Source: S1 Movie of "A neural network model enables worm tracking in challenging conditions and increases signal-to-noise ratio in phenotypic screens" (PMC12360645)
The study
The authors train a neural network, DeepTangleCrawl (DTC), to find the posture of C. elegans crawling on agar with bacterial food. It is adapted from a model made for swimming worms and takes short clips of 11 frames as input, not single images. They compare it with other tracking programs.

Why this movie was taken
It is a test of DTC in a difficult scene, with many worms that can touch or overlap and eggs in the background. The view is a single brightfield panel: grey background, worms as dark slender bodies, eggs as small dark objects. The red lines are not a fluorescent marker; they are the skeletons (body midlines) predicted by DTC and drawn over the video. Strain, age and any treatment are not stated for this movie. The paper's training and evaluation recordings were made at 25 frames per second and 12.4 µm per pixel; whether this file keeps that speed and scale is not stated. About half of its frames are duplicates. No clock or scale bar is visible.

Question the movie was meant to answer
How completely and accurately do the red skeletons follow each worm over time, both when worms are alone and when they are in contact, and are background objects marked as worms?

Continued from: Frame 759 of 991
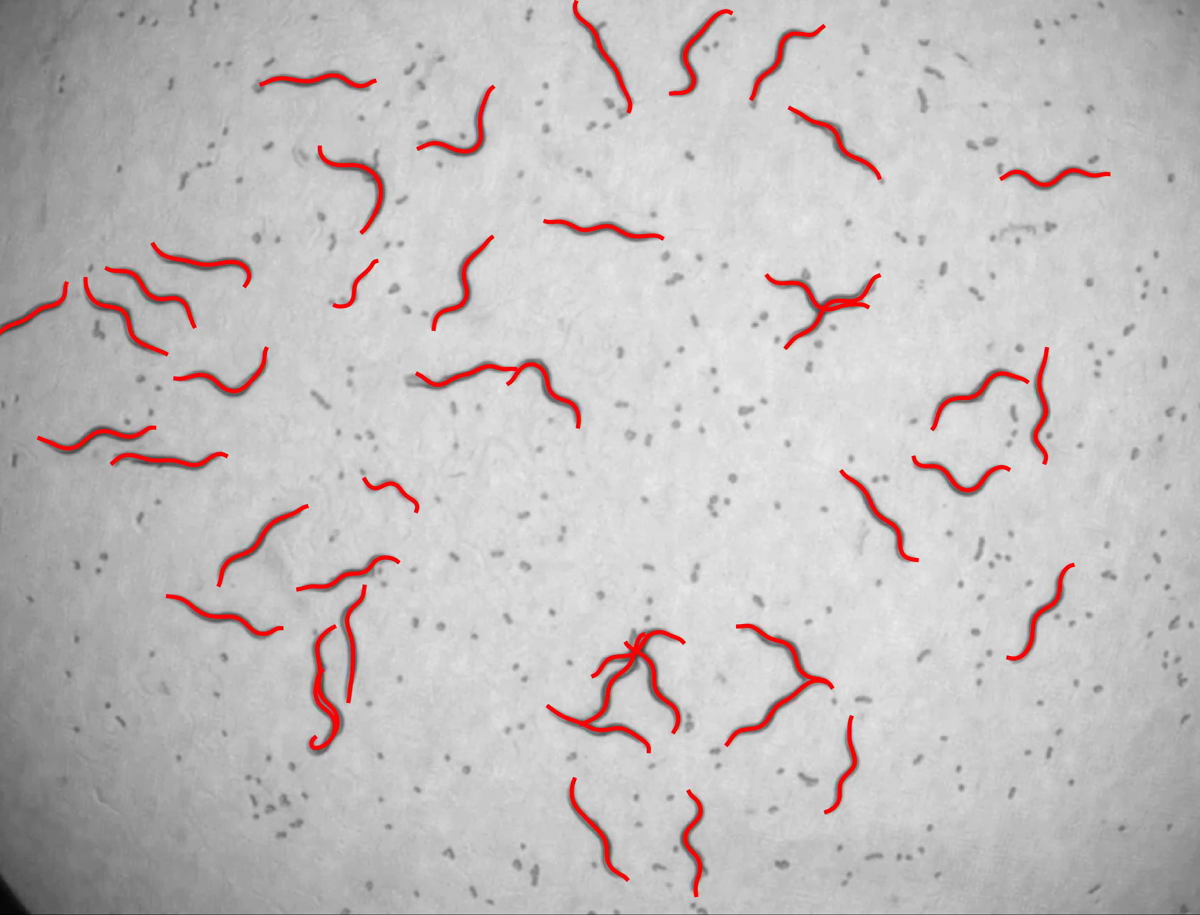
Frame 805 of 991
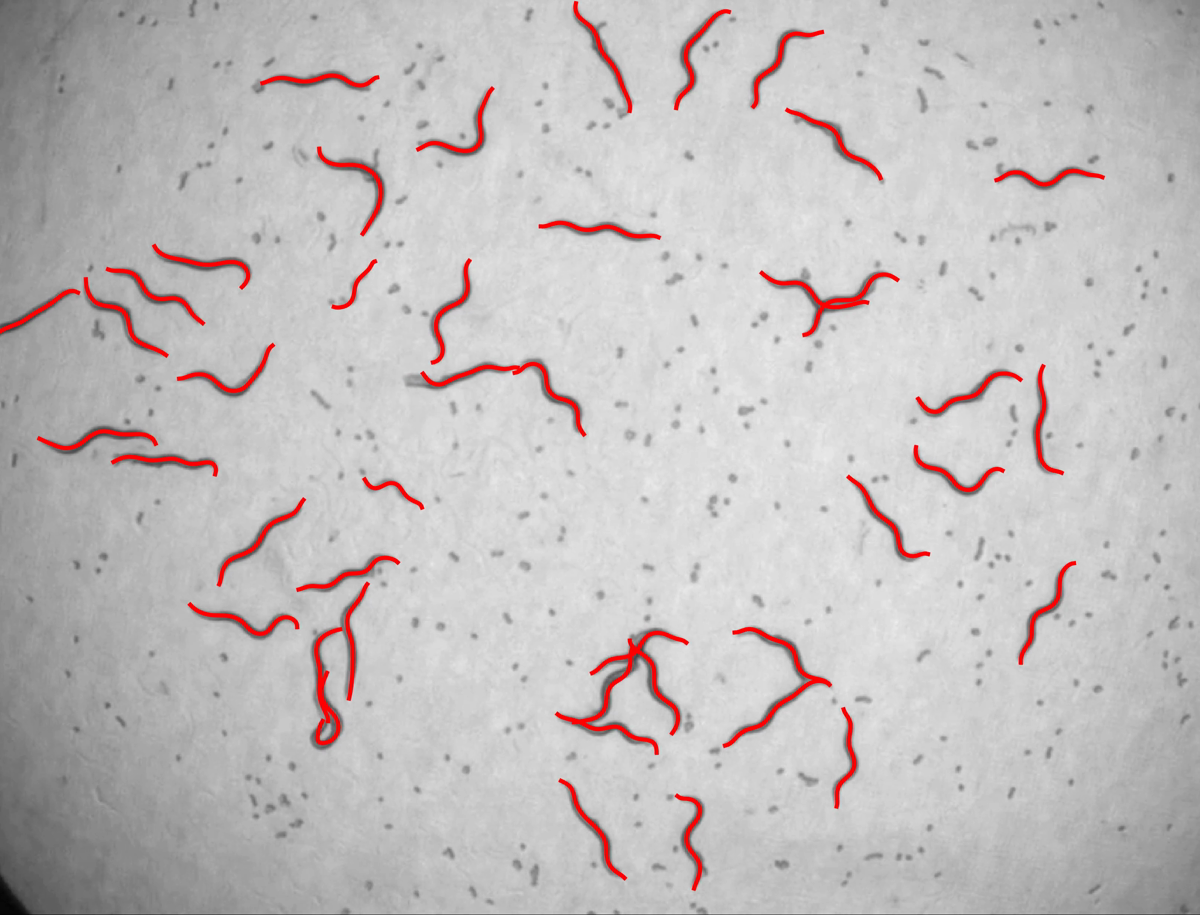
One partner of the nearly still crossed pair now crawls: its lower-left end draws in as its upper-right end extends by about a seventh of a body length. These coupled shifts suggest that the two ends belong to one worm, sliding on a travelling bend while its partner holds almost still. Both midlines remain, but the right-hand fit stays doubtful.

The lone S-shaped worm above centre steadily slides lower-end first by about a quarter of its length, bending that tip as it nears the central left body. At lower left, a worm advances by about a fifth, its leading tip curling up, likely a head bend. Its neighbour in the parallel pair tightens a terminal hook into a loop, so sustained muscle contraction on the inner side probably exceeds an ordinary crawling bend. Two midlines persist, though their ends inside the overlap are uncertain.

The central left midline briefly reaches the pale outer end, then retreats, leaving it uncovered. The outer end itself stays still, so this is probably an unstable fit beside an inert remnant; a motionless second worm remains possible.

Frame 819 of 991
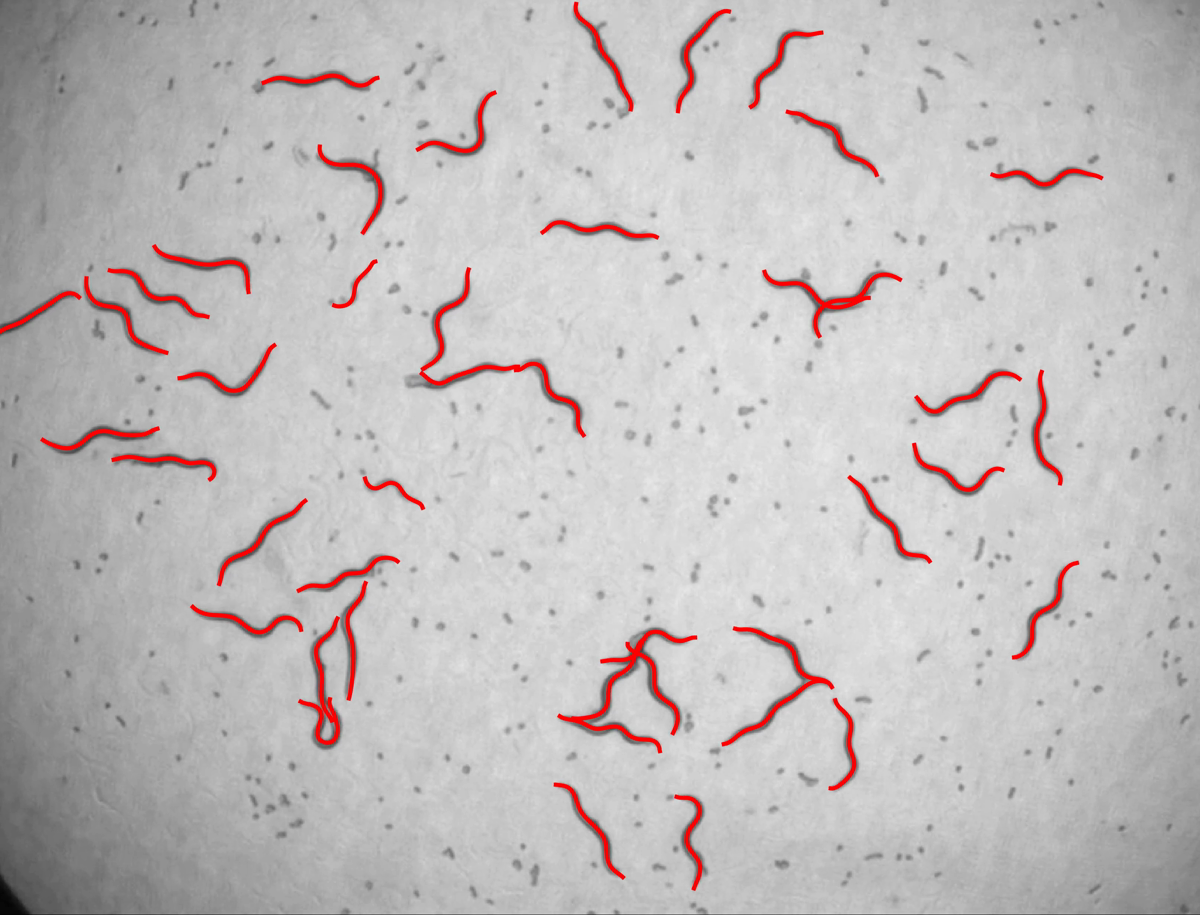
The looped worm in the lower-left parallel pair tightens its bend until the tip crosses the overlap and comes out on the far side. The tip changes place early and then holds, so a strong one-sided muscle contraction probably persists. Whether the tip crosses its own body or only its neighbour's is unclear, as is whether this is a head making a deep turn or a tail curl. Two midlines remain, but they shift abruptly inside the overlap, so part of the change may be a corrected fit.

The lone S-shaped worm above centre continues its lower-end-first slide and now meets the central left body; both keep separate midlines, and the dark outer end stays uncovered.

In the lower-central cluster, the uppermost worm slides rightward by about a tenth of its length, both ends moving together. The worm beside the lower-right pair creeps toward their junction as its lower end is drawn up. In the crossed pair, the moving partner's two ends still shift together slightly, weakly supporting one body.

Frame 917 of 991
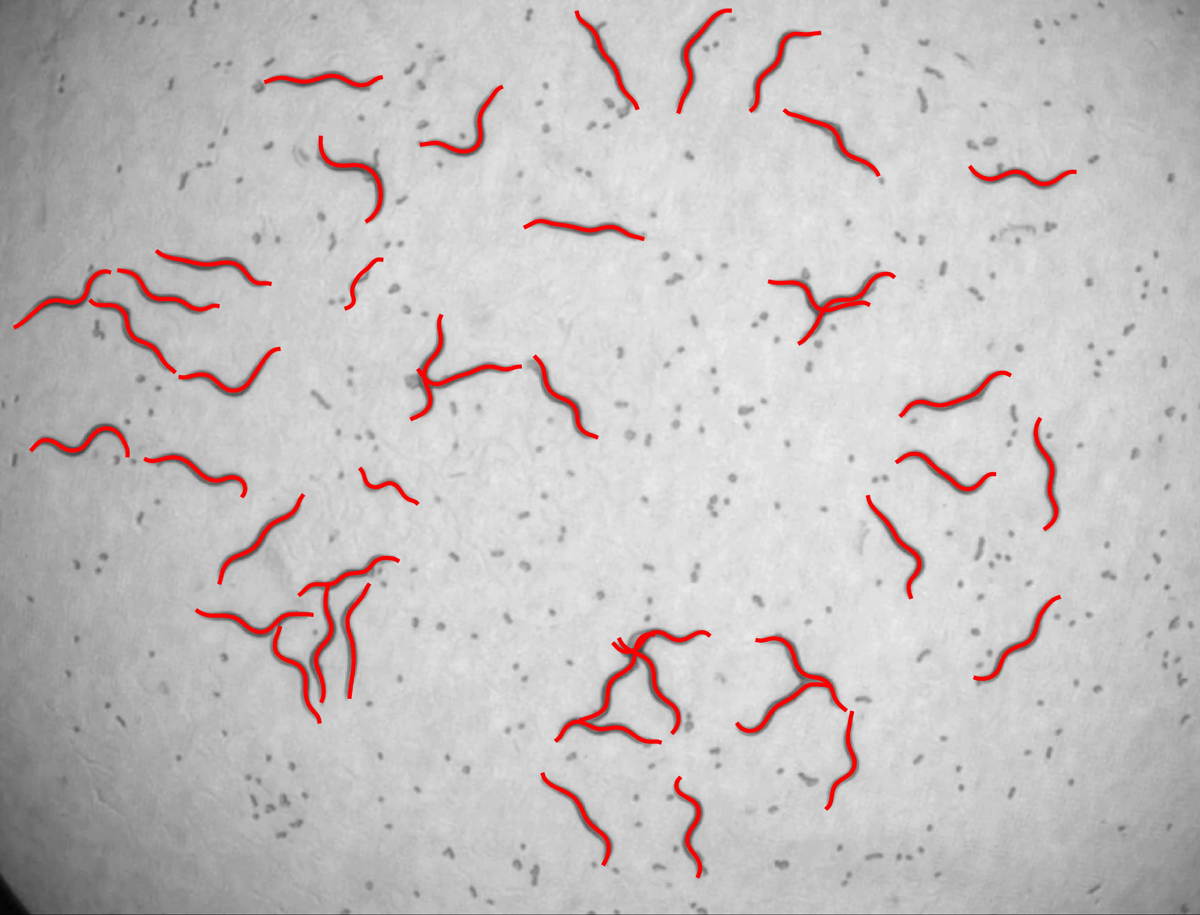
The looped worm at lower left completes what looks like an omega turn. The tip that crossed to the far side now leads upward, and the rest of the body is drawn around the bend until the loop opens about midway through the interval; the worm then creeps on more slowly and meets another worm. This escape supports that tip being the head rather than a curled tail. The same tip trailed when this worm slid up its neighbour's flank, so that slide was probably the reversal before the turn. The deep one-sided contraction has probably given way to ordinary alternating bends, leaving the body nearly reversed. Two midlines emerge from the overlap.

The lone S-shaped worm crosses the central left body lower-end first, its rear following. The neighbour on the other side withdraws, ending their contact; the pale outer end stays uncovered. At the left, the edge worm crawls in and bends its leading tip upward at a neighbour, with both traced. The upper of the two short bodies loses its midline while still visible, then regains it, another intermittent detection.

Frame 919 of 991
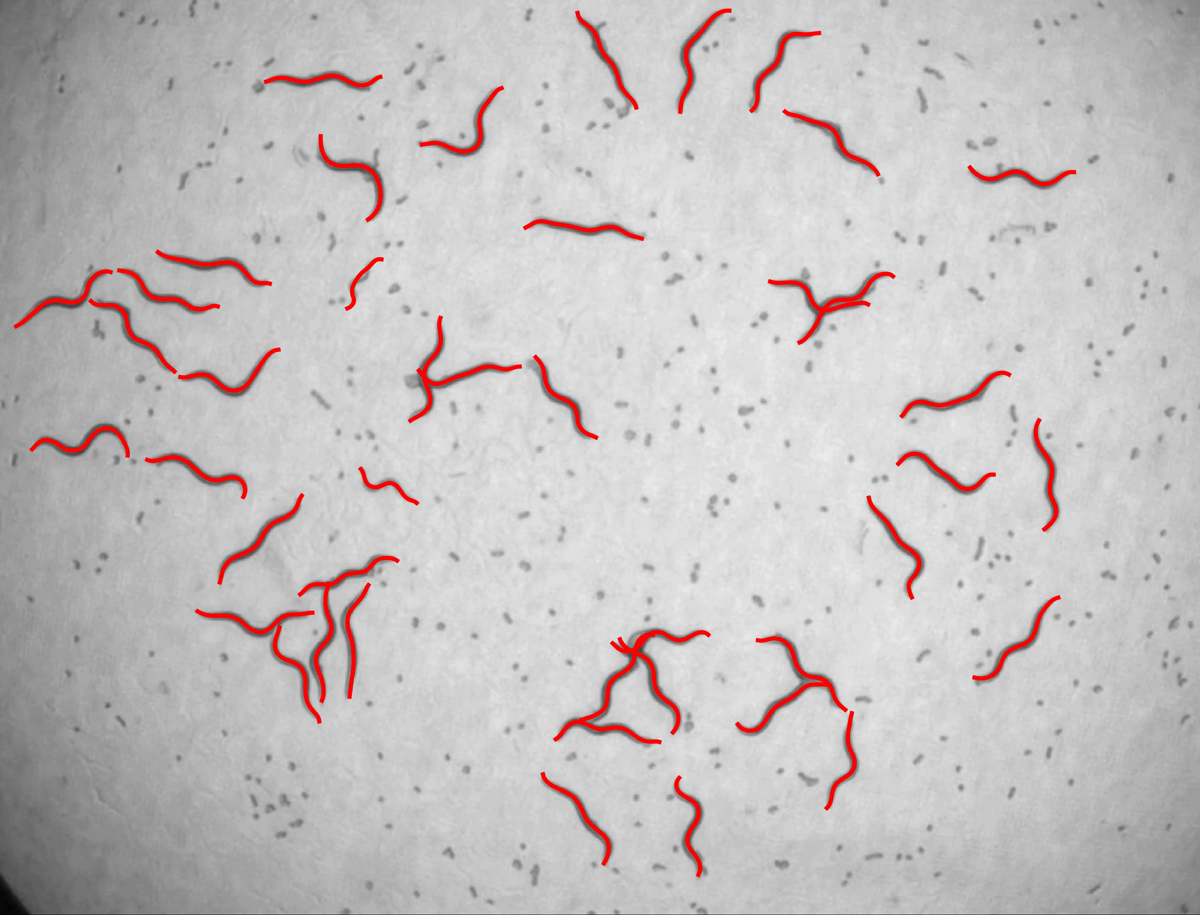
The worms barely move, because this interval again covers only a small part of a body wave; no turn, reversal or new contact can be read from it. The lone S-shaped worm crossing the central left body may creep on lower-end first: its upper end draws in and its lower end extends by about two percent of its length, matching its earlier, larger slide. The rightmost worm shows a similar hint, with both ends shifting slightly toward its lower end. Such paired shifts fit bodies sliding along their tracks, but alone they are close to fitting jitter.

The lower-left worm that made the omega-like turn holds its new, open posture, so the deep bend has not returned. The touching worms there and at lower right keep separate midlines. The uncovered strip at the lower-central junction, the doubtful right-hand ends of the crossed pair and the exposed outer end of the central left body all persist. Both short bodies remain traced, and no egg is visibly marked.

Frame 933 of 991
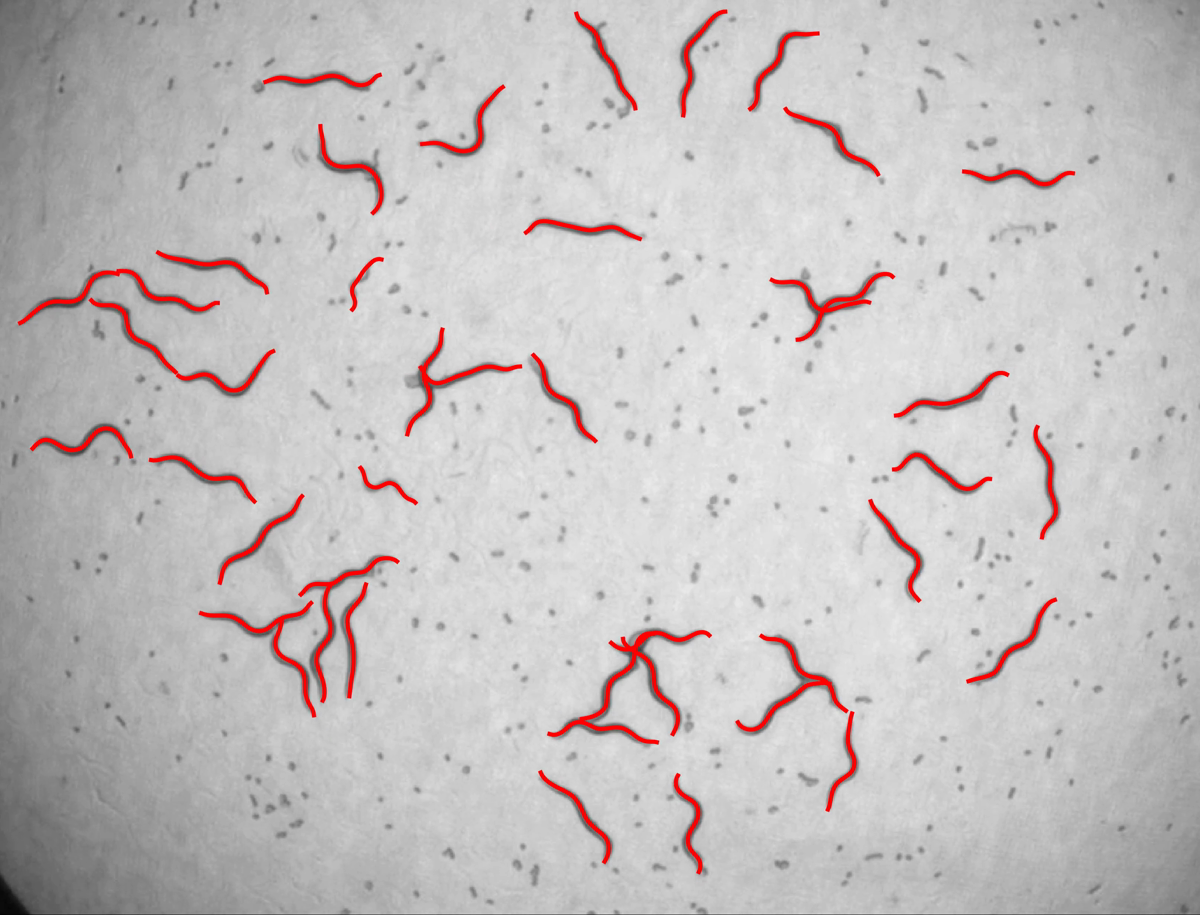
Several worms are caught in slow forward crawling, with leading tips bending as their bodies slide along existing tracks. The lone S-shaped worm moves lower-end first across the central left body by about a tenth of its length, both ends shifting together, so the tiny slide suspected last time was real. The rightmost worm does the same by about seven percent.

At the left, the edge worm extends until its leading tip meets its neighbour's end, and both midlines stay separate. Below it, another worm abruptly straightens its hooked right tip early in the interval, then holds it while its rear creeps after it. That probably reflects relaxation on the inner side of the bend and contraction on the outer side, as in a head sweep; because the change is so sudden, a corrected fit may contribute.

In the lower-left group, one worm slides upward beneath its neighbour, whose right tip lifts, probably another local bend. The exposed outer end beside the central left crossing and the crossed pair's doubtful right-hand ends persist. No egg is visibly traced.

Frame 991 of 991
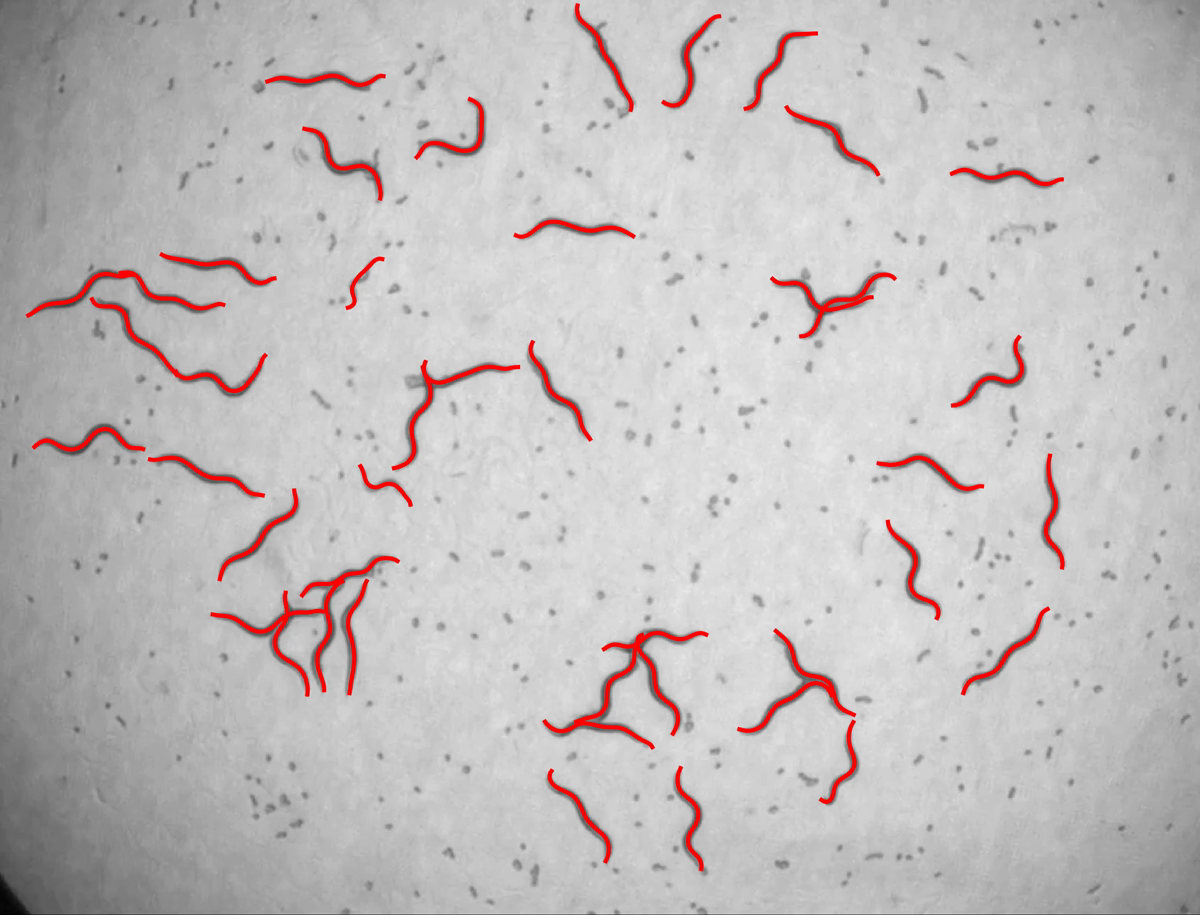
The worms end the movie still crawling slowly, and the uppermost one near the right side changes direction. It had been creeping toward its lower-left end; it now advances with its upper-right end leading by about half its length. That tip curls downward, straightens, then sweeps upward while the rear follows the older bends. The alternation probably reflects anterior muscles contracting first on one side, then the other, which would make this end the head and the earlier creep a slow reversal, but its other tip also swung earlier, so head and tail are not certain. The rightmost worm and the lower-left one of this group keep sliding lower-end first by about a fifth to a quarter.

The lone S-shaped worm almost clears the central left body, leaving the pale outer end uncovered. At lower left, a worm pushes its tip through its neighbour, which slides rightward onto the next; their midlines stay separate. The edge worm begins to overlap its neighbour.

DTC therefore follows most contacts, but the crossed pair's right-hand ends remain doubtful. No egg is visibly traced.

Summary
*C. elegans* crawls by contracting dorsal and ventral body-wall muscles in antiphase. The bends pass along the body, and sideways grip on the agar turns them into thrust. Times are frame numbers, because playback speed is not stated.

Throughout, a minority of the roughly 40 worms crawled along their own tracks, while many only swung an end or held still. The rightmost worm slid about one body length between frames 539 and 663. A worm above centre made a complete omega turn: it slid with one end leading, probably a reversal (263–283), folded the other end into a closed loop by 345, and slid that end along its own flank until it emerged (355–397). It then left behind the curled end, the rest of the body following through the bend (479–663), and kept going that way. A lower-left worm slid up its neighbour's flank (663–737), curled its trailing tip into a loop (757–805), brought it out on the far side by 819 and left behind it by 917, a second omega-like turn. Contacts formed and broke as worms crawled, as when the lone S-shaped worm crossed the central left body (819–991). In the lower-central cluster the upper junction held throughout, while the lowest worm had separated by 187 and rejoined by 623.

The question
The movie answers this partly. Lone worms are traced nearly end to end, and most contacts keep one plausible midline per body: the top contacts (crossing until about 65, touching at 195–225 and again at 507–537), the self-contact (345–355), and the lower-right trio (479–737). In the companion movie S2, the same scene traced by Tierpsy, the total skeleton length is about half as great, the crossed pair receives no skeleton, and two touching worms are sometimes joined in one line.

Failures are visible. The upper short body, a live worm that swings one end, has no midline in about a quarter of the frames (337–405, 411–489, 521–569, 581–625 and 881–905). The central left worm is wholly untraced at 451–479 and 647–685, although Tierpsy traces it at frames sampled in both gaps. The broad end left uncovered there at 757–991 is not clearly a failure: it is pale, tube-like and never moves, so it may be a carcass or shed cuticle. A similar fixed strip lies beside the crossed pair's right-hand ends, where the fit remains doubtful. Lines also shift abruptly inside the lower-left overlap (805–819). I saw no egg traced. Without manual annotation, accuracy cannot be quantified, and uniform lines do not show whether identities persist.

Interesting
First, rovers and near-stationary worms share one plate. They could be in roaming and dwelling states, which PDF and serotonin signalling stabilise in other studies (PMC8660023), but age, health or local food could also differ. I am confident of the difference, not the cause. Longer tracking with individual identities would show whether worms switch; *mod-1* or *pdfr-1* mutants would test the pathways.

Second, two worms turned deeply, each after a slide with the opposite end leading. This matches reversal, deep bend and forward run, a sequence in which the head slides along the ventral side (PMC3614513). In the lower-left worm the tip crossed the overlap; if it crossed its own body, this could be the deeper delta turn (PMC5030097). The sequence above centre is clear; head and ventral side are inferred. Higher magnification, with calcium imaging of AVA and AVB, would test this.

Third, the upper part of the lower-central cluster persists while other worms come and go. This could be social aggregation, as in *npr-1* mutants or some wild strains, or simply slow worms that met by chance. I am unsure, with only one cluster. Comparing contact durations with simulated random encounters, across known strains and oxygen levels, would test it.

